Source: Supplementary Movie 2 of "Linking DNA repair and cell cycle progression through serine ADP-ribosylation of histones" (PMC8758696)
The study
The authors use the amoeba Dictyostelium, whose histone genes can be replaced or mutated, to test what ADP-ribosylation of the histone H3 variant H3b at serines 10 and 28 does in DNA repair and cell division. They compare parental Ax2 cells, cells lacking H3b (h3b−), and h3b− cells carrying wild-type H3b or an S10T S28A mutant, untreated or exposed to the DNA-breaking drug phleomycin.

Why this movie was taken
To illustrate how nuclei were scored for micronuclei in living cells. Cells express GFP-H2B (green, marks chromatin). There are two panels: left labelled "Normal nucleus", right labelled "Mincronucleus" (sic, micronucleus). Strain and treatment of each panel are not stated. Frames are 2D projections of confocal stacks (60x objective), 30 s apart; 21 frames, so about 10 min if each frame is one time point. In the experiment, treated cells were imaged between 2 and 6 h after phleomycin. No clock is printed. Scale bar 5 µm.

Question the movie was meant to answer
How do the labelled nuclei in the two panels look over time, and how do they differ in shape, number of bodies and movement?

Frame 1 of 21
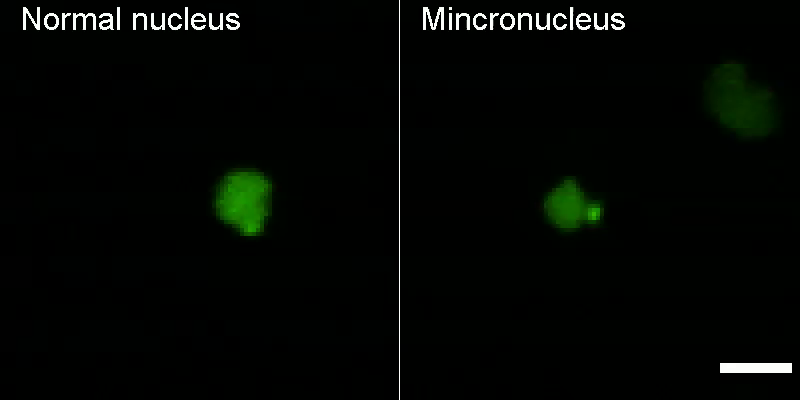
Each amoeba normally packs its genome, six chromosomes in the haploid Dictyostelium cell, into one nucleus. GFP-H2B is built into nucleosomes, so the signal here is chromatin; the cell bodies are unlabelled. At mitosis, a spindle inside a largely intact nuclear envelope pulls the chromosomes apart. In other cells, a fragment without a centromere, as a double-strand break can leave, or a lagging chromosome may miss the main mass and be packaged separately as a micronucleus. The study asks whether H3b, through ADP-ribosylation of serines 10 and 28, helps prevent such errors after phleomycin breaks DNA. Strain and treatment are not given for these cells.

Both main nuclei appear to be in interphase, with spread-out chromatin and no condensed plate or separating masses. The normal nucleus holds its chromatin in one body about 4 µm across, with a short, slightly brighter lobe continuous with the rest, probably a bulge of the deformable nucleus. In the other panel, a main nucleus about 3 µm wide has a compact body of roughly 1 µm at its edge, brighter than the nucleus and so probably denser in chromatin. One frame cannot tell whether a thin bridge joins them, or how the body arose. A fainter, two-lobed nucleus nearby probably belongs to another cell.

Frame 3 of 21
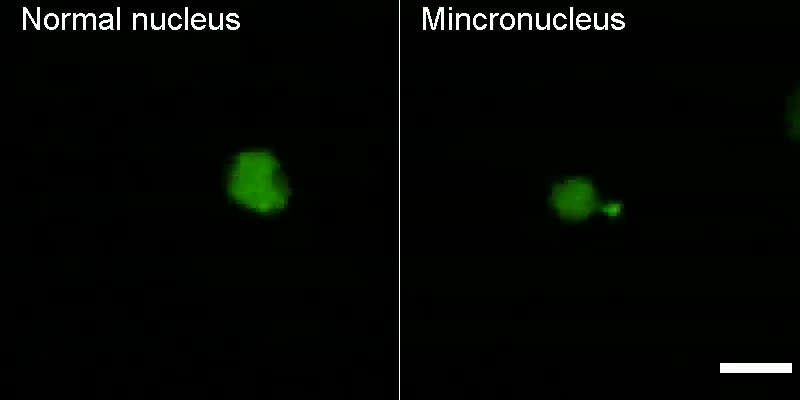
The small chromatin body is moving away from its main nucleus but may still be tethered to it. Over about a minute their centres separate from roughly 2 to 2.7 µm, and a faint GFP-H2B strand now spans the gap, about twice as bright as overlapping blur from two separate bodies would make it. That fits a chromatin bridge or a drawn-out neck of nuclear envelope, so the body could be a bleb still joined to the nucleus rather than a fully separate micronucleus. The pull probably comes from the cytoskeleton and streaming cytoplasm as the amoeba crawls. The main nucleus loses its pointed tip and rounds up.

The normal nucleus travels about 1.5 µm, and its lobe broadens back into the single mass, supporting a deformable bulge. A rim that was already dim on one flank deepens into a notch; it may be a DNA-poor nucleolus, which in Dictyostelium lies against the envelope (PMC6406644), or a fold. The neighbouring nucleus moves almost out of view, probably carried by its migrating cell.

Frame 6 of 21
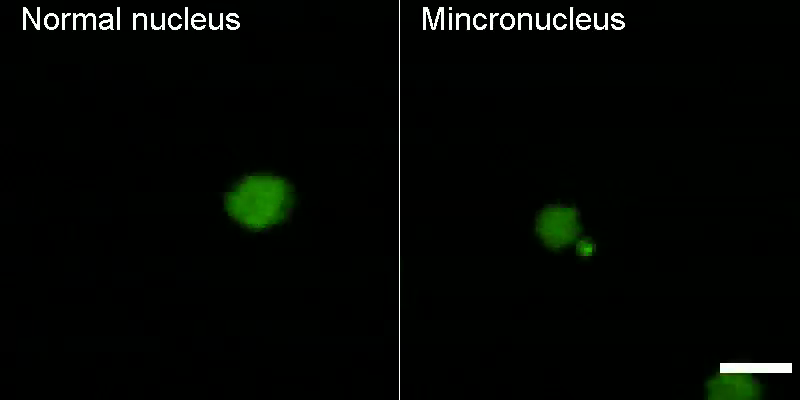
The small chromatin body and its main nucleus now travel as a pair, so they are probably tethered or carried in the same stretch of cytoplasm. The widening seen earlier did not continue. Within about 30 s their centres closed from about 2.7 to 2.3 µm, and the body swung around the nucleus by roughly 25°. The angle then held, and the spacing stayed between about 2.3 and 2.5 µm, while the pair moved, fastest in the last step. An elastic link could produce this recoil, but so could cytoplasmic flow or tilting in the projection. The strand is no longer distinct, but the gap at the end still holds slightly more signal than blur explains, so a thin link may persist. The body stays compact, round and brighter than the nucleus, with no sign of remerging.

The normal nucleus remains one body, moves about 1.4 µm and smooths into an oval. Its dim notch persisted for about a minute before shrinking to a faint rim, which fits a nucleolus turning out of profile or a fold relaxing. Another nucleus enters the micronucleus field, probably in a different migrating cell.

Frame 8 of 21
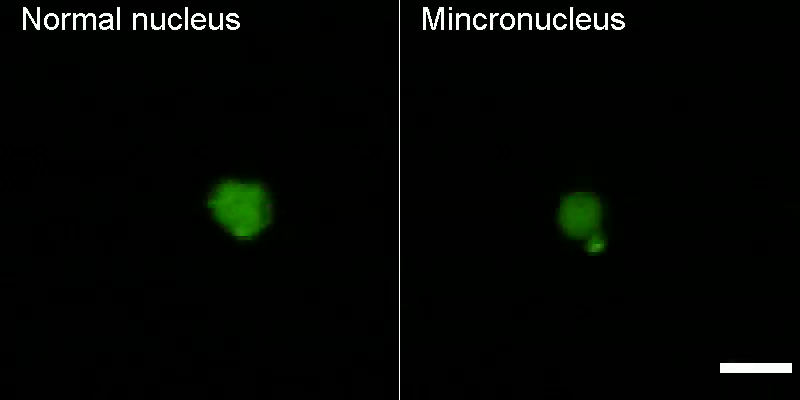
The small chromatin body now swings around its main nucleus without moving away from it. It sweeps about 55° one way in 30 s, then about 80° back in the next 30 s, while the centres stay 2.3 to 2.5 µm apart. Something holds it near the nuclear surface, but a short link fixed at one spot would limit so wide a swing; a longer or sliding tether, or confinement by crowded cytoplasm, fits better. Turning of the whole nucleus could also carry the body, since Dictyostelium nuclei are linked to the centrosome and its microtubules. Yet a blunt corner on the nuclear edge shifts by only about 20° during the first sweep, which argues against rigid rotation there; the nucleus then rounds up and loses this landmark. Signal in the narrow gap is no more than blur would give, so it is not evidence of a bridge. The body stays compact and separately visible, so it is not remerging.

The normal nucleus drifts about 1.3 µm and changes from an oval to an angular shape with a shallow dent, yet remains one chromatin mass, probably moulded by cytoskeletal forces. A dim rim persists on the same side, which fits a peripheral nucleolus.

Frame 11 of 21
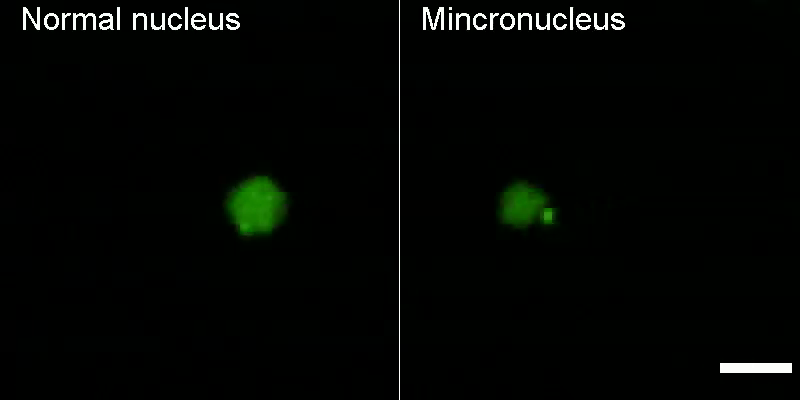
The small chromatin body is now towed behind its main nucleus, which suggests a link between them or shared confinement. The nucleus travels about 4 µm in 90 s at a steady 1.3 to 1.5 µm per 30 s, while the body swings roughly 40° to its trailing side. Their centres stay 1.9 to 2.3 µm apart, ending near the closer value. Streaming cytoplasm carrying both could look similar, and no distinct strand is visible. The nucleus also develops a blunt corner on its trailing side. The body shifts toward this corner, which itself moves little, so turning of the whole nucleus explains the swing less well. The body remains compact and has not remerged.

The normal nucleus moves about 1.1 µm and loses its dent. A small, brighter spot stands out at its edge for at least 30 s, continuous with the main mass. It lies on the same side as the bright lobe seen at the start, so it is more likely a lasting dense chromatin domain than a passing bleb. It could be the cluster of all six centromeres, which lies just inside the envelope beside the centrosome (PMC13510849), but no centromere marker is present.

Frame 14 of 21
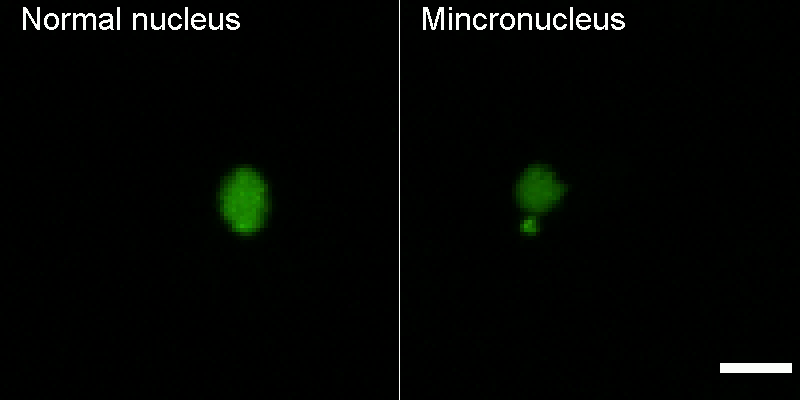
The main nucleus slows and reverses course, yet the small chromatin body stays with it. The nucleus advances about 0.7 µm, then turns back and ends about 1.5 µm from its start. The body swings about 35° one way, 20° back, then 70° the first way again, while the centres part from 1.9 to 2.5 µm. Staying close through a reversal fits a slack tether, though streaming cytoplasm could move both, and no distinct strand crosses the gap.

The nucleus keeps its corner at first, stretches briefly toward the body, then shows a sharp point on the same side the corner had occupied, about 100° away from the body. That side trailed before and leads now, so the point follows neither the body nor the direction of travel. It may mark a fixed feature of the nucleus, such as a stiffer region or an attachment to the cytoskeleton, but nothing labelled here identifies it. The body remains compact and bright.

The normal nucleus switches between oval and round, ending about 3.5 by 4.8 µm, still one mass. Its bright edge spot fades and returns on the same side, favouring a lasting dense chromatin domain over a passing bleb.

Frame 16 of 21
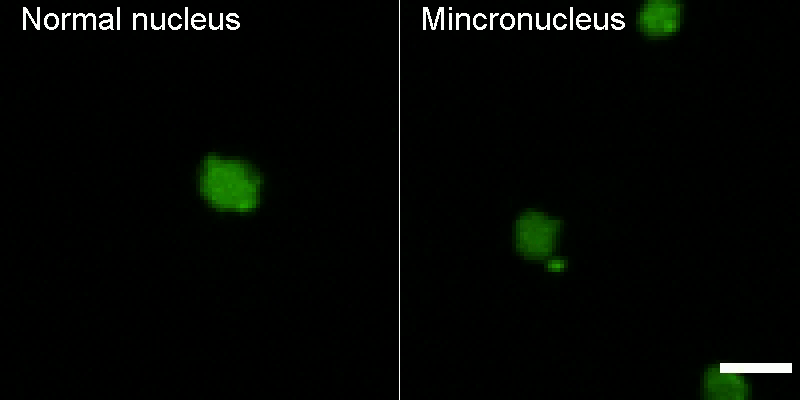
The small chromatin body now travels ahead of its main nucleus, so it cannot simply be towed: cytoplasmic flow probably carries both, or the nucleus pushes it along. The nucleus moves about 1.7 µm, then 1.4 µm. It first closes on the body, from about 2.5 to 2.2 µm between centres, before the body moves ahead to about 2.5 µm and swings roughly 35° sideways. The body stays compact, with no distinct strand. The nuclear point shifts in the same rotational sense but earlier, so rigid turning alone fits poorly. That point now trails, again showing that it does not depend on the direction of travel.

The normal nucleus turns by roughly 40 to 50°, its long axis, bright edge spot and dim rim all shifting the same way, which favours a fixed dense chromatin domain in a rotating nucleus. A blunt lobe forms on its leading side, opposite the spot. In Dictyostelium cells migrating toward attractants the centrosome usually lies behind the nucleus (PMC9179490), so a spot at the trailing end would fit centrosome-associated centromeres, though neither structure is labelled. An entering neighbour nucleus also has a bright edge spot, so this feature is not unique to one nucleus.

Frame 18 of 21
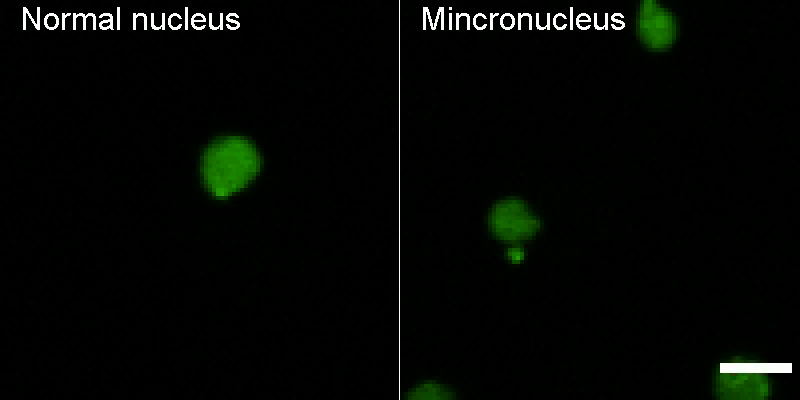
The small chromatin body now follows its main nucleus instead of leading it, so the pair keeps together through another change of course. A slack tether fits this, though streaming cytoplasm carrying both remains possible. The nucleus moves about 1.3 µm, then about 1 µm in a new direction. The centres close from about 2.5 to 2.2 µm, then part again to 2.4 µm, with no distinct strand. The nuclear point shifts around the edge by roughly 35° first; the body swings about 30° the same way only in the next step. This repeated lag again argues against rigid rotation. The body remains brighter than the nucleus and has not remerged.

The normal nucleus absorbs its blunt lobe within 30 s, then turns by roughly 45°, its edge spot now at a narrowed trailing end. The spot's survival through this supports a fixed dense chromatin domain. A neighbouring nucleus also grows a tapered tip with no separate body, so nuclear points are probably ordinary deformation, not a sign of micronucleus formation.

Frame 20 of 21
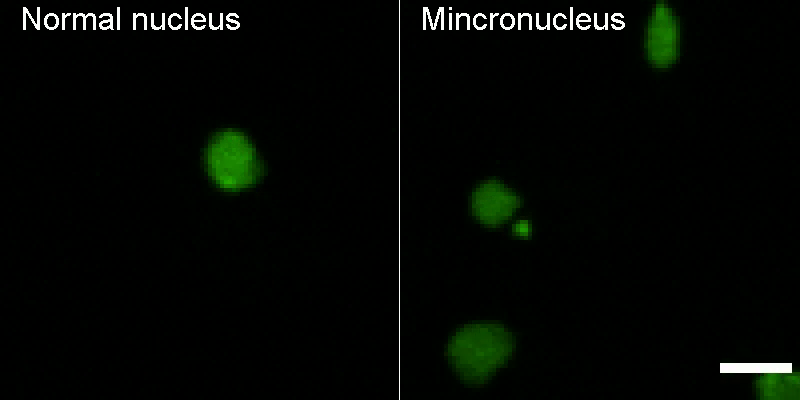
The small chromatin body lags as its main nucleus turns, ending on the nucleus's trailing side. The nucleus moves about 1.3 µm away from the body, then veers roughly 90° and travels another 1.5 µm. The body nearly matches the first step but covers only about 0.6 µm in the second, so most of its 40° swing comes from the nucleus moving past it. Their centres part from about 2.4 to 2.6 µm, almost as far as when the early strand was visible. This time the gap is much darker, with no more signal than blur would give, so no continuous chromatin strand is detectable; a link could remain only if it is very thin or DNA-free. Uneven cytoplasmic flow could explain the lag without one. The nuclear point smooths away, then returns on the same side, supporting reversible deformation.

The normal nucleus moves about 0.9 µm and then most of the way back, keeping its bright edge spot. A dim shoulder, present for at least 30 s, now flanks its main mass, fitting a chromatin-poor peripheral nucleolus or a thin fold. A neighbouring nucleus is drawn into a spindle shape without dividing masses, probably squeezed or stretched as its cell migrates.

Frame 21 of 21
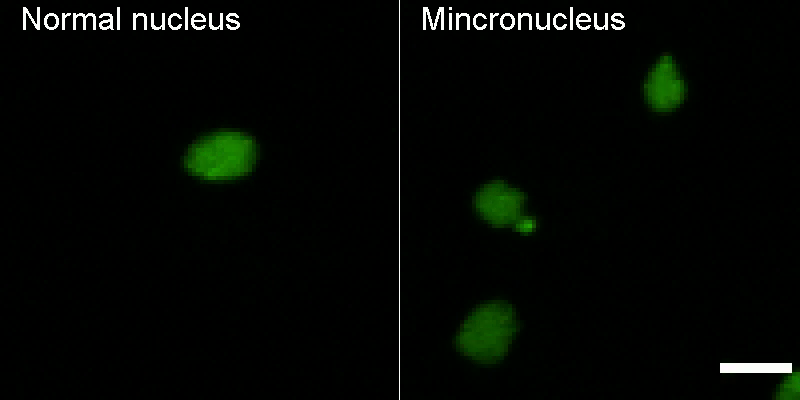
The small chromatin body closes back on its main nucleus instead of escaping. Their centres come together from about 2.6 to 2.3 µm while the nucleus moves only about 0.4 µm. GFP-H2B signal returns to the gap, but blur between two bodies this close accounts for it, so near-contact is enough and a link need not have re-formed. The body stays compact and brighter than the nucleus, so this is not remerging. The nuclear point broadens into a shoulder.

The normal nucleus stretches to about 5 by 3.5 µm, its long axis now almost crosswise. Its dim shoulder flattens into the rim, which fits a fold relaxing or a peripheral nucleolus turning out of profile. Its edge spot is less distinct. The neighbouring nucleus moves about 3.4 µm and becomes a teardrop with a trailing tip, probably shaped by drag or by a cytoskeletal attachment at its rear.

Over about 10 min, both main nuclei move and deform without dividing; the persistent extra body sets the micronucleus panel apart. A continuous strand is visible only early on, so whether the body is still tethered, and how it formed, remain unresolved.

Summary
Dictyostelium normally keeps its genome in one nucleus, whose GFP-H2B-labelled chromatin is moved and moulded, probably by the cytoskeleton and streaming cytoplasm. Over about 10 min (times from the 30 s interval), the normal nucleus stays a single body of roughly 3.5 to 5 µm. It is lobed at 0 min, oval at 2.5 and 6.5 min, narrowed at one end at 8.5 min and elongated at 10 min.

The other main nucleus, about 3 to 3.5 µm wide, keeps a compact chromatin body of about 1 µm beside it. The two separate to about 2.7 µm between centres by 1 min, with a faint strand between them, then close by 2.5 min. The body swings around the nucleus at 2.5 to 3.5 min, trails it by 5 min, stays with it through a reversal by 6.5 min, leads at 7.5 min, and follows again from 8.5 min. At 9.5 min the two are almost as far apart as at 1 min, but the gap is now dark. The body never remerges or escapes. No nucleus visibly enters mitosis, so the body's origin lies before the movie.

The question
The movie answers the descriptive question clearly for these two examples. The normal nucleus is one chromatin mass that changes shape reversibly (frames 1, 6, 14, 18, 21). The micronucleus panel shows a rounder, intermittently pointed nucleus plus one small, bright body, distinct in frames 6, 14 and 18, clearly separated in frame 20 and nearly touching the nucleus in frames 1 and 21. Both main nuclei drift and deform; the extra body and its shifting position separate the panels.

The movie only partly shows that this body is a separate micronucleus: a thin link is likely in frame 3, whereas frame 20 shows no detectable chromatin strand. It cannot show what H3b or phleomycin does: strain and treatment are unstated.

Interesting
1. The body stays about 2 to 3 µm from its nucleus, centre to centre, through turns and a reversal, while sweeping over about 120° of the nuclear edge. A fixed short link fits this wide sweep poorly; a slack or sliding tether, or confinement in shared cytoplasm, fits better. The early strand may have broken or thinned by 9.5 min. Confidence in the pairing is high, in a lasting tether low. Faster 3D imaging with an envelope marker, then laser cutting of the gap, would test it.

2. The body is brighter than its nucleus throughout, although it is small. Its chromatin may be compacted and poorly transcribed. It carries very roughly a fifth of the nucleus's projected signal, but a projection may overstate a small body's share, so it could hold a fragment or up to about one chromosome. In the authors' companion movie, an anaphase bridge breaks and leaves a fragment of similar size that comes to lie beside a daughter nucleus, a plausible but unseen origin here. Confidence is moderate for density, low for content and origin. Summed GFP-H2B in 3D, centromere and telomere probes, and filming from mitosis onward would test this.

3. The normal nucleus carries a brighter patch on one side from the first frame, clearest as an edge spot in later frames, where it shifts with the long axis; a neighbour shows a spot too. It could be the centromere cluster, which lies beside the centrosome (PMC13510849). The spot is often on the trailing side, where the centrosome usually lies in directed migration (PMC9179490). A dim rim on another flank in most frames may be a peripheral nucleolus. Confidence is moderate that the spot is a chromatin domain, low on identity. Co-imaging centromere, centrosome and nucleolar markers would distinguish these.

